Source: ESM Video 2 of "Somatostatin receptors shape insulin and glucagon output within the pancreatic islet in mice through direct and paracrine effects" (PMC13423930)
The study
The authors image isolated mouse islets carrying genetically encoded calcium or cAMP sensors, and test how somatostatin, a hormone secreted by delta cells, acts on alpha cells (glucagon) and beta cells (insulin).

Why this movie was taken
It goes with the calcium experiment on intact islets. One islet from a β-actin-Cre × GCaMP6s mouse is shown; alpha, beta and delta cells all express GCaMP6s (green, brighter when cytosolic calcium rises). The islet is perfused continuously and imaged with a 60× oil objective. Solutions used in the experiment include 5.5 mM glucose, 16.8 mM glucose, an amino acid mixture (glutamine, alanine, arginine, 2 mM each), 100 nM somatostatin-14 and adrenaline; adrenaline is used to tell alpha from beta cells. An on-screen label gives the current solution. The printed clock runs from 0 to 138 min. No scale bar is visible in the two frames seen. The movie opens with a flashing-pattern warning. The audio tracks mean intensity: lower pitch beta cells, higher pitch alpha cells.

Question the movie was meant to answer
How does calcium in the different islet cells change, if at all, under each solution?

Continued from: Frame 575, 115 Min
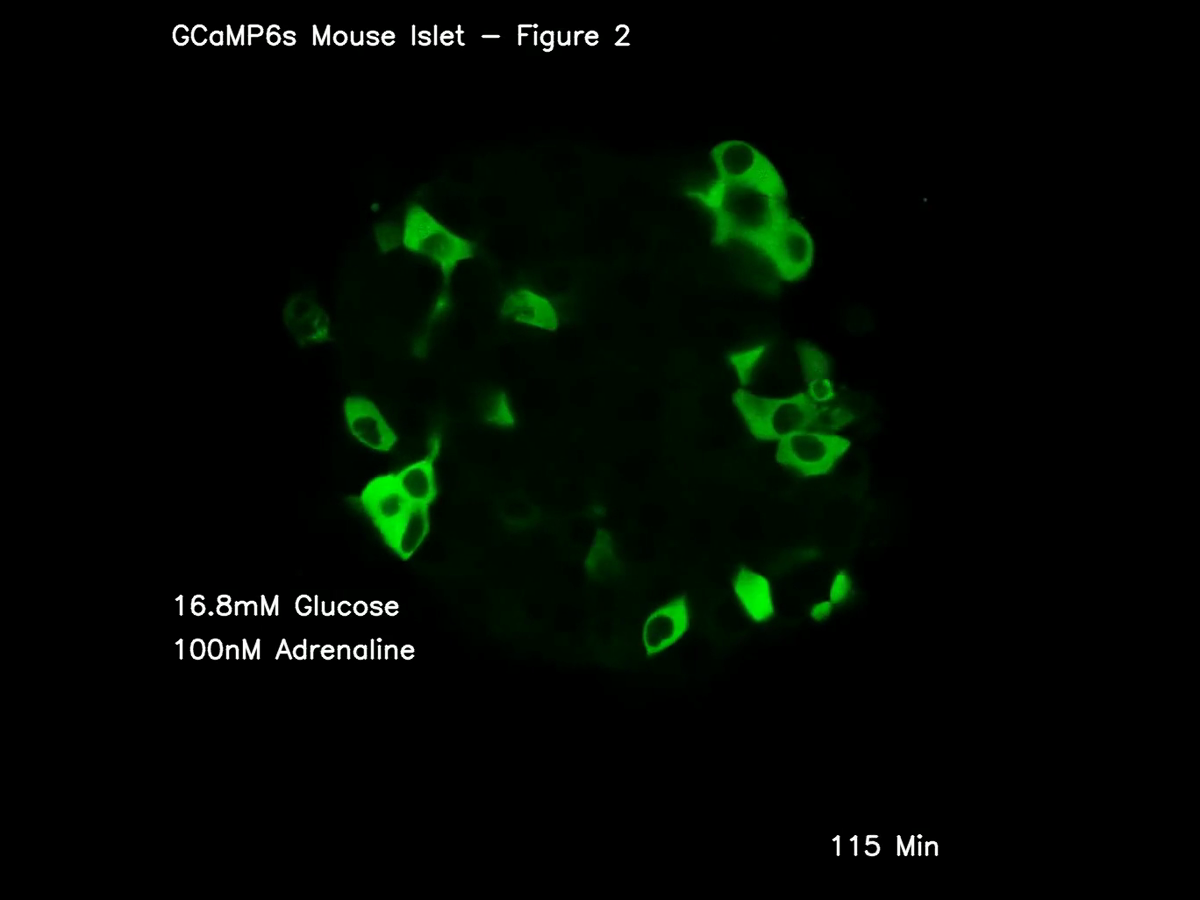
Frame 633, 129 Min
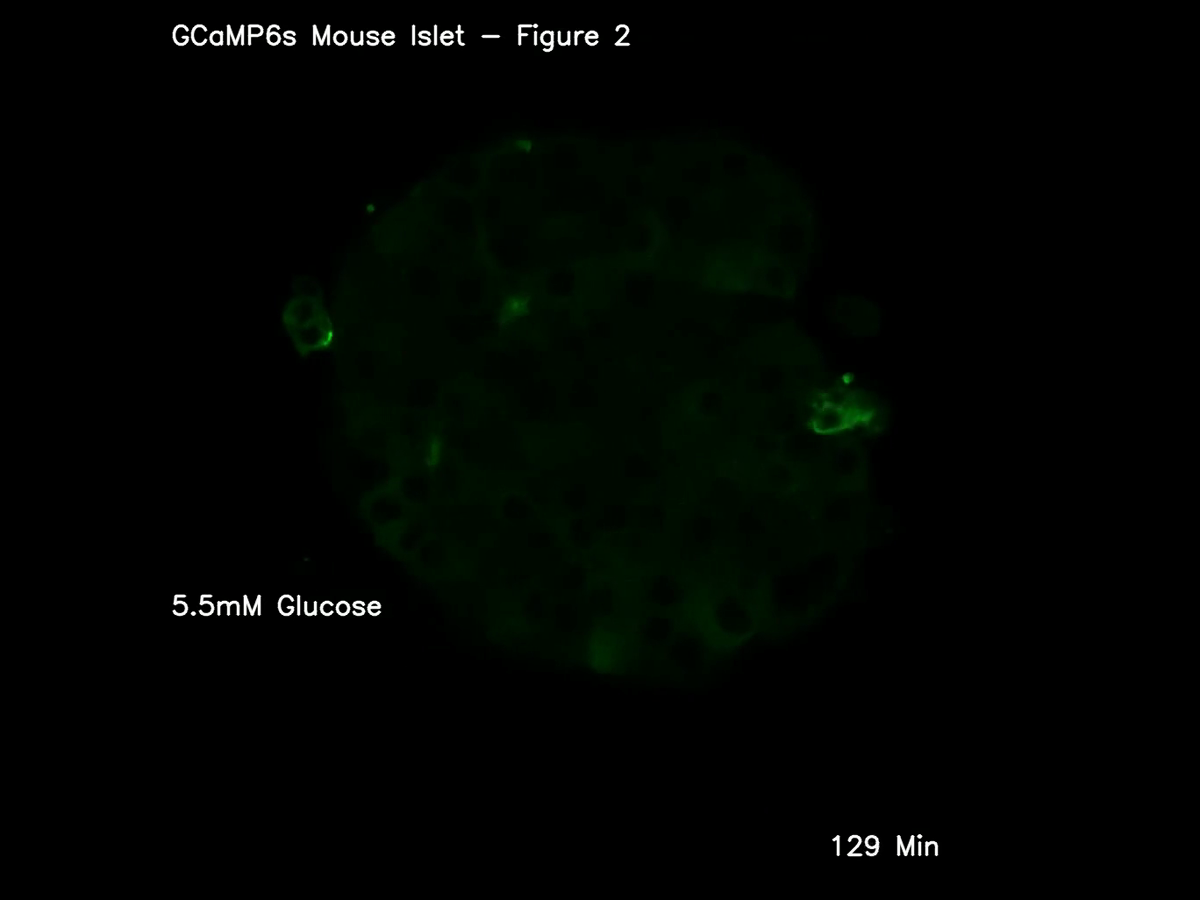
The islet releases its adrenaline brake, fires one more beta-cell calcium wave, then returns to rest. Presumed beta cells stay near silent until 123 min, about 11 min from the collapse at 112 and longer than their recent glucose troughs. This strengthens the case for α2-adrenoceptor inhibition. The adrenaline label goes at 122 min. By 124, with the label at 5.5 mM glucose, beta cells refire across the islet, the rim about 30 s ahead of the core. Residual glucose and lagging metabolism probably keep KATP channels closed after the Gi brake lifts. One flank fades by 127 min while much of the core stays active, and nearly all are low by 129 as glucose drive wanes.

Most probable alpha cells stay bright through 119 min, although two rim cells are dark at 117, one of which relights by 120. Some dim by 122, and nearly all lose their prominence by 124. Adrenaline washout is the simplest cause, but renewed beta- or delta-cell secretion could contribute. They do not visibly refire by 129, so low beta-cell calcium alone does not promptly activate them. The triangular process-bearing cell flashes only once, faintly, at 121 min, unlike the sustained alpha-cell response.

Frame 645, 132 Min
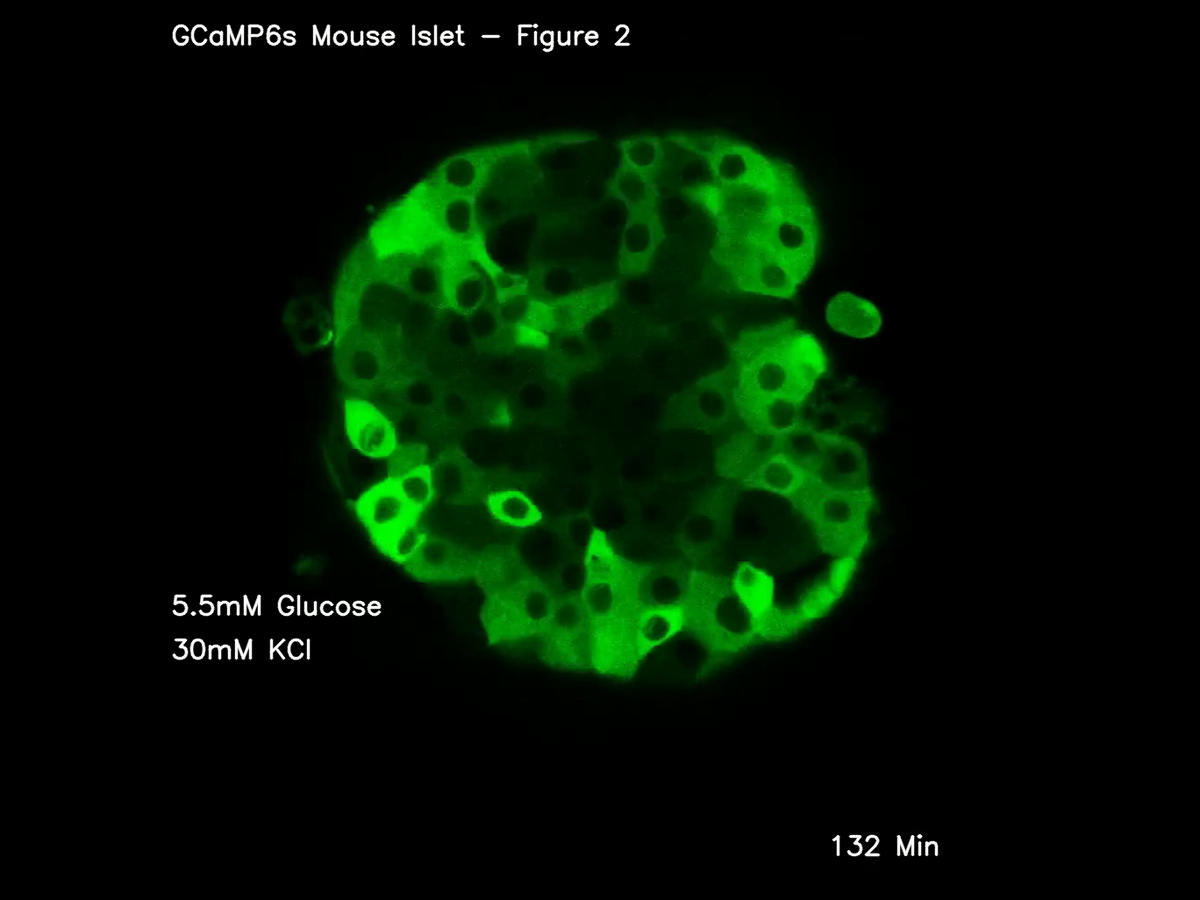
The islet is forced into calcium entry by 30 mM KCl. Raising outside potassium shifts the potassium equilibrium potential to roughly −40 mV, so cells depolarise even with KATP channels open, and voltage-gated calcium channels open. Most sampled cells are near silent from 129 into minute 132; then, within that minute, GCaMP6s rises sharply as the KCl label appears. Their silence at 5.5 mM glucose therefore reflected absent depolarisation, not lost channels or exhausted sensor.

Both populations respond. The lower-flank cluster and interior ring-shaped cell, probably alpha, are brightest, with presumed beta cells around them. The detached round cell also rises, showing that it is excitable, though not which type it is. The dim core probably reflects slower KCl arrival, since it brightened in earlier waves.

The grainy marginal cells do not rise, fitting non-excitable or damaged cells unless focus shifted. Some dark spaces stay dark, perhaps vessels or cells without sensor. Just before KCl, the process of the triangular cell lights, as it did between glucose waves, and a second thin process in the lower interior, near where one flashed in the early resting period, lights faintly at the same time.

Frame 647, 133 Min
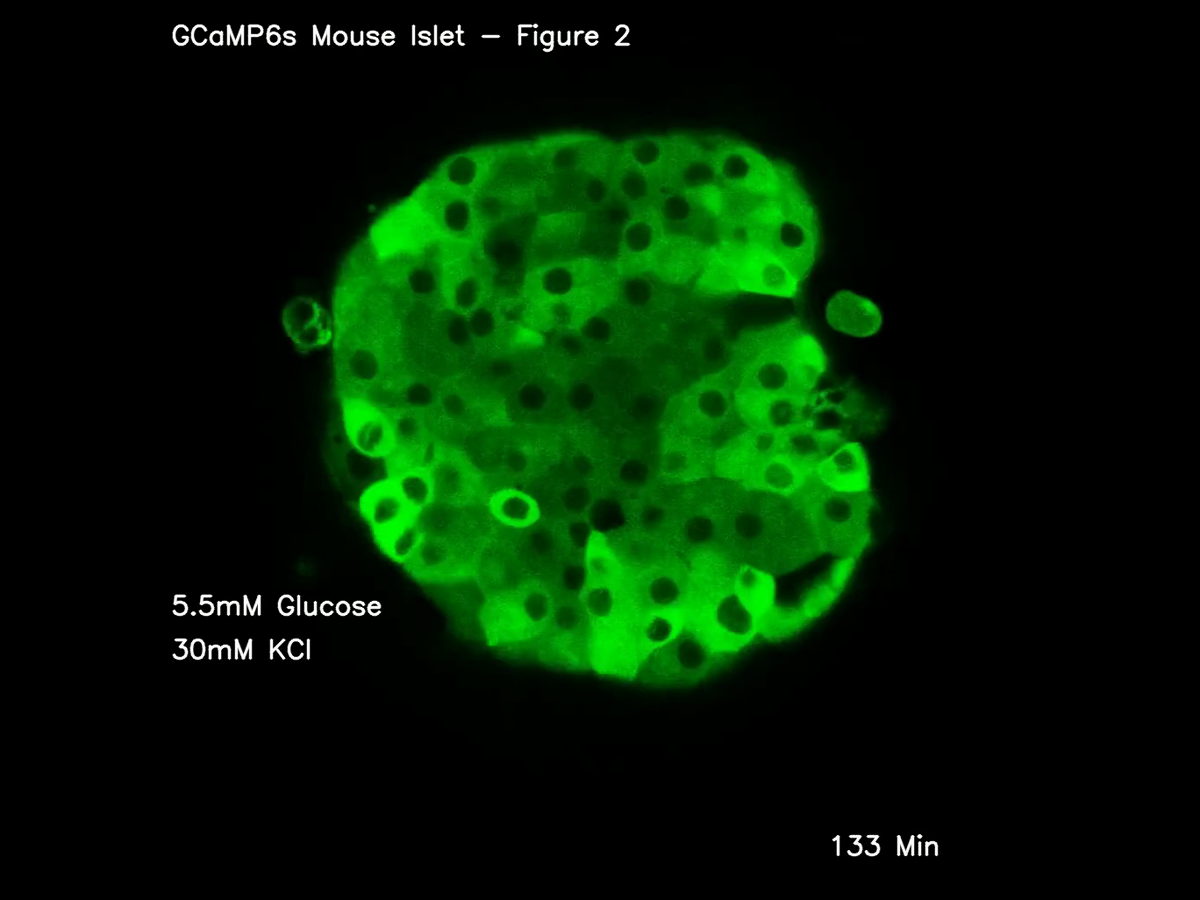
The islet now completes its KCl-forced calcium entry: the core, nearly dark at 132 min, fills with GCaMP6s by 133. This supports slow potassium arrival, since the imposed depolarisation needs neither KATP closure nor a lead from coupled neighbours. Several large dark profiles in the upper lobe and lower flank also fill around their nuclei, so they are sensor-expressing, excitable cells rather than vessels.

The core still stays dimmer than the rim, but some steps follow sharp cell borders. Diffusion alone would give a smoother gradient, so cells probably also differ in sensor level or calcium channel density. The probable alpha cells hold their high signal, and a flank rim cell joins them. The interior ring cell looks rounder, perhaps from KCl-driven swelling or a slight focal shift.

My earlier reading that the grainy marginal cells do not respond looks wrong: both brighten around their vacuole-like spaces, probably with delayed calcium entry, although focus could contribute. The notch and one elongated rim space remain dark, fitting gaps or vessels.

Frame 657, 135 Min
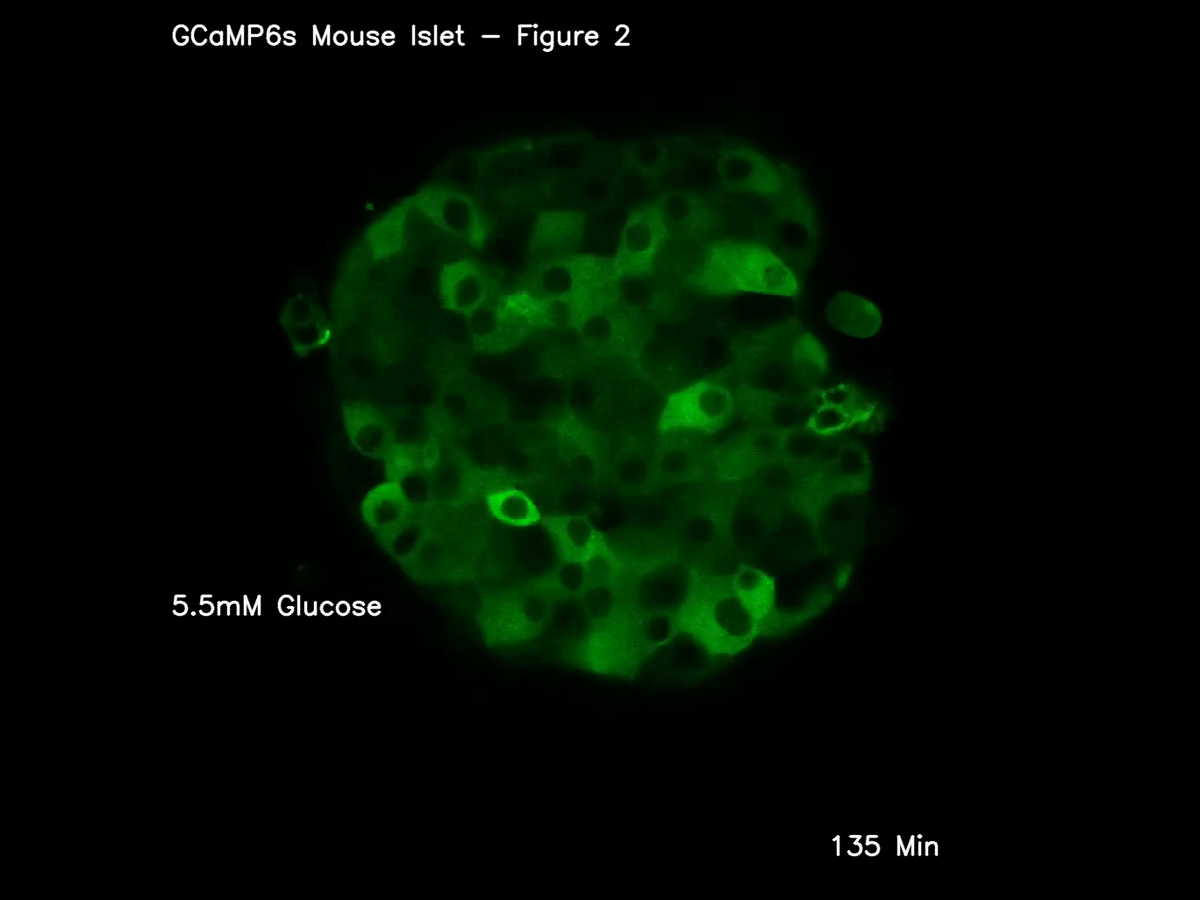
The islet repolarises as raised potassium washes out, and most cells stop calcium entry. The core reaches its highest GCaMP6s signal at 134 min, while KCl is still on the label, and the rim is already dimming by the time the label disappears half a minute later. The core then reaches half its fall about 10 s after the rim. This lag fits slow solution exchange into the core. The steep, islet-wide fall comes within minute 135: at 5.5 mM glucose, open KATP channels can probably restore a negative membrane potential, while pumps clear calcium.

Recovery is uneven. An interior polygonal cell, one beside the notch and a lower-rim pair stay bright, through slower clearance, residual activity or higher sensor expression. The interior ring cell dims, then brightens slightly as its neighbours fall, suggesting that this probable alpha cell resumes its own activity. It tapers again, consistent with reversible swelling, though a small focal shift is possible.

My delayed-entry reading of the grainy marginal cells now weakens: one faded before the KCl label disappeared, while the other brightens during washout. Damage, focus or autofluorescence may contribute.

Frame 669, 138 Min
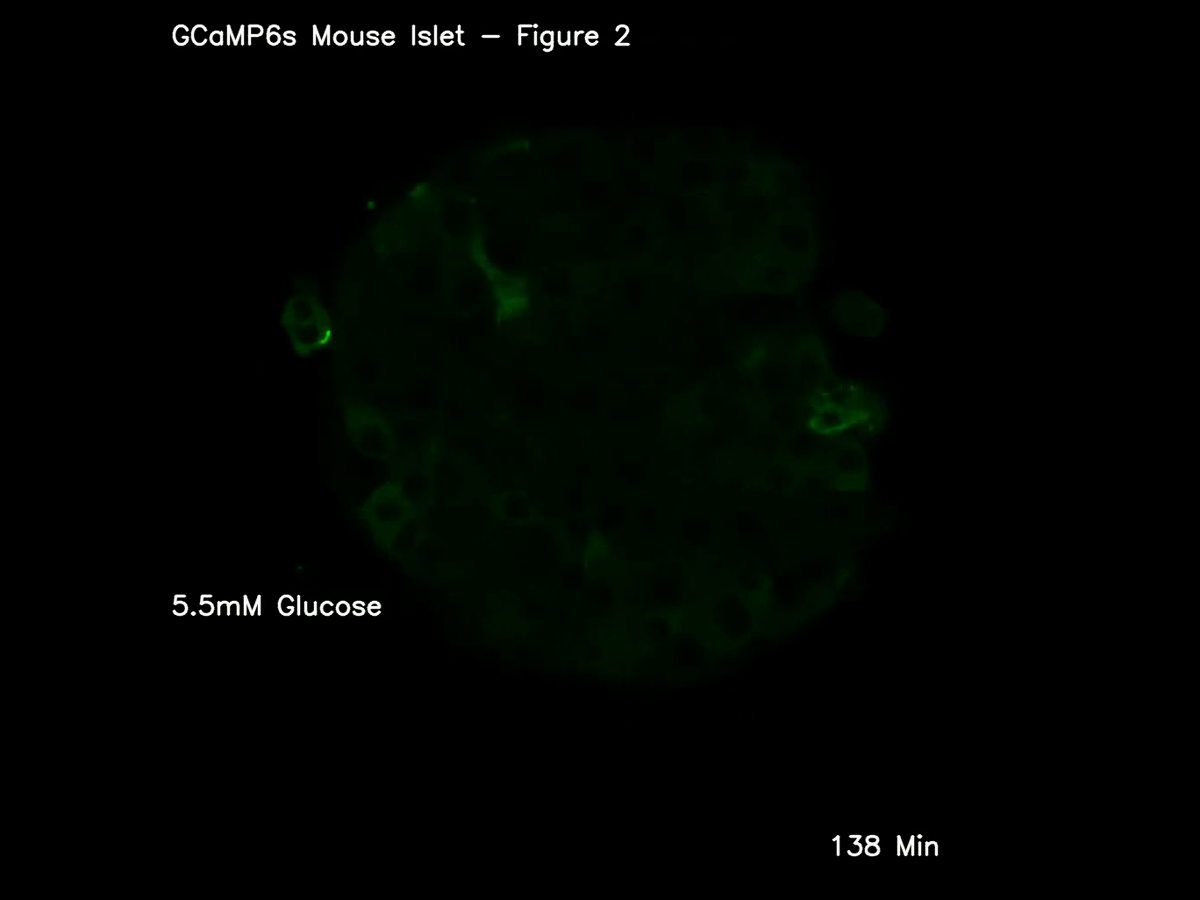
The islet finishes recovering from KCl and returns to rest at 5.5 mM glucose. GCaMP6s falls steeply into minute 136, then tails off until most cells are near silent by 138. GCaMP6s decays within seconds, so the minutes-long tail probably reflects potassium washout and calcium clearance by membrane and ER pumps. Open KATP channels then keep beta cells below threshold.

The interior polygonal cell fades smoothly, favouring slower clearance or more sensor over renewed firing. The left-flank margin cell dims later still. The interior ring cell is already dark by 136, so its rebound was one brief transient, and my claim that it resumed its own activity was too strong. Probable alpha cells do not refire together.

Non-beta signals persist. One compartment of the grainy marginal cluster flares at 136 and fades by 138, independently of the islet. Within minute 138, a thin curved process lights up, joining the grainy interior spot beside a dark space. This is the triangular cell that flared between glucose waves, not the process that flashed in the early resting period, which lies lower in the islet and stays quiet here. Its activity with beta cells silent shows that it can fire on its own; a delta cell or pericyte remains possible.

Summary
The islet couples nutrients to calcium entry, then to hormone release, which was not measured. At 5.5 mM glucose most cells, presumably beta cells, stay quiet. Glucose at 16.8 mM triggers a near-global GCaMP6s rise (12–14 min), a trough (17 min) and waves whose cycle lengthens from about 2–3 min (20–27 min) to 4 min (31–39 min). ATP-driven KATP closure, calcium feedback and gap junctions probably produce them. Amino acids activate previously dark, mantle-biased cells by 42 min, while beta-cell calcium rises and becomes sustained. Somatostatin (label 62–72 min) darkens most of these cells within about two minutes; many flare again within about a minute of its removal. Amino acid withdrawal is followed by a beta-cell trough (94 min) and smaller, slower waves. Adrenaline lights the mantle-biased cells and cuts short a beta-cell wave (112 min), supporting alpha identity. Beta cells fire once more from 124 min, then rest. KCl raises calcium in nearly all cells (132–134 min), showing they remain excitable, and the islet recovers by 138 min.

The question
The movie answers most of it for this islet. Beta cells rise and oscillate in high glucose, hold sustained calcium with amino acids, dim only about 15% in somatostatin, partly as a continuing decline, and fall silent in adrenaline. Probable alpha cells respond together to amino acids (42 min) and adrenaline (112–115 min) and pulse singly between. In somatostatin, signal across seventeen amino-acid-responsive cells falls by about 40% relative to the islet, then recovers on washout. The effect is partial: single cells still pulse at 67–71 min. Gaps in any one cell can be spontaneous, so the population fall and recovery are the stronger evidence. Delta cells cannot be identified, and one islet without a time-matched control cannot settle it.

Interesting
1. A triangular interior cell with a long process flares as beta cells fall or before they rise (16, 22, 26, 31, 38–39, 93 min) and at rest (132, 138 min). It stays dark in amino acids and shows only brief, faint transients in adrenaline, so it is probably not alpha. Delta cells carry filopodia-like processes (PMC6697679) but are coupled to beta cells (PMC5767697). A pericyte is possible: ATP co-released with insulin gives adenosine, which dilates mouse islet capillaries (PMC7843926), so beta-cell activity could quiet it. A second process lower in the islet also flashes at rest. Confidence: high for the pattern, low for identity. Test: somatostatin, NG2 and macrophage staining after imaging, and adenosine receptor block.

2. The rim leads the core by 20 s or more in some waves (13, 37, 96, 103, 124 min) but by under 8 s in others (18–33 and 40 min), and falls in 16.8 mM glucose are nearly simultaneous. Glucose access or rim metabolism may set who starts, while coupling ends the wave. Confidence: moderate. Test: faster calcium and ATP imaging at several depths, with gap junctions blocked.

3. The glucose rhythm slows, from 2–3 min to 4 min and, after amino acids, to about 8 min with smaller peaks. Slower metabolic recovery, a lasting amino acid effect or rundown could explain it; bleaching could shrink peaks but not lengthen the cycle. Confidence: high for the slowing, low for the cause. Test: a long recording in constant glucose with NAD(P)H imaging.

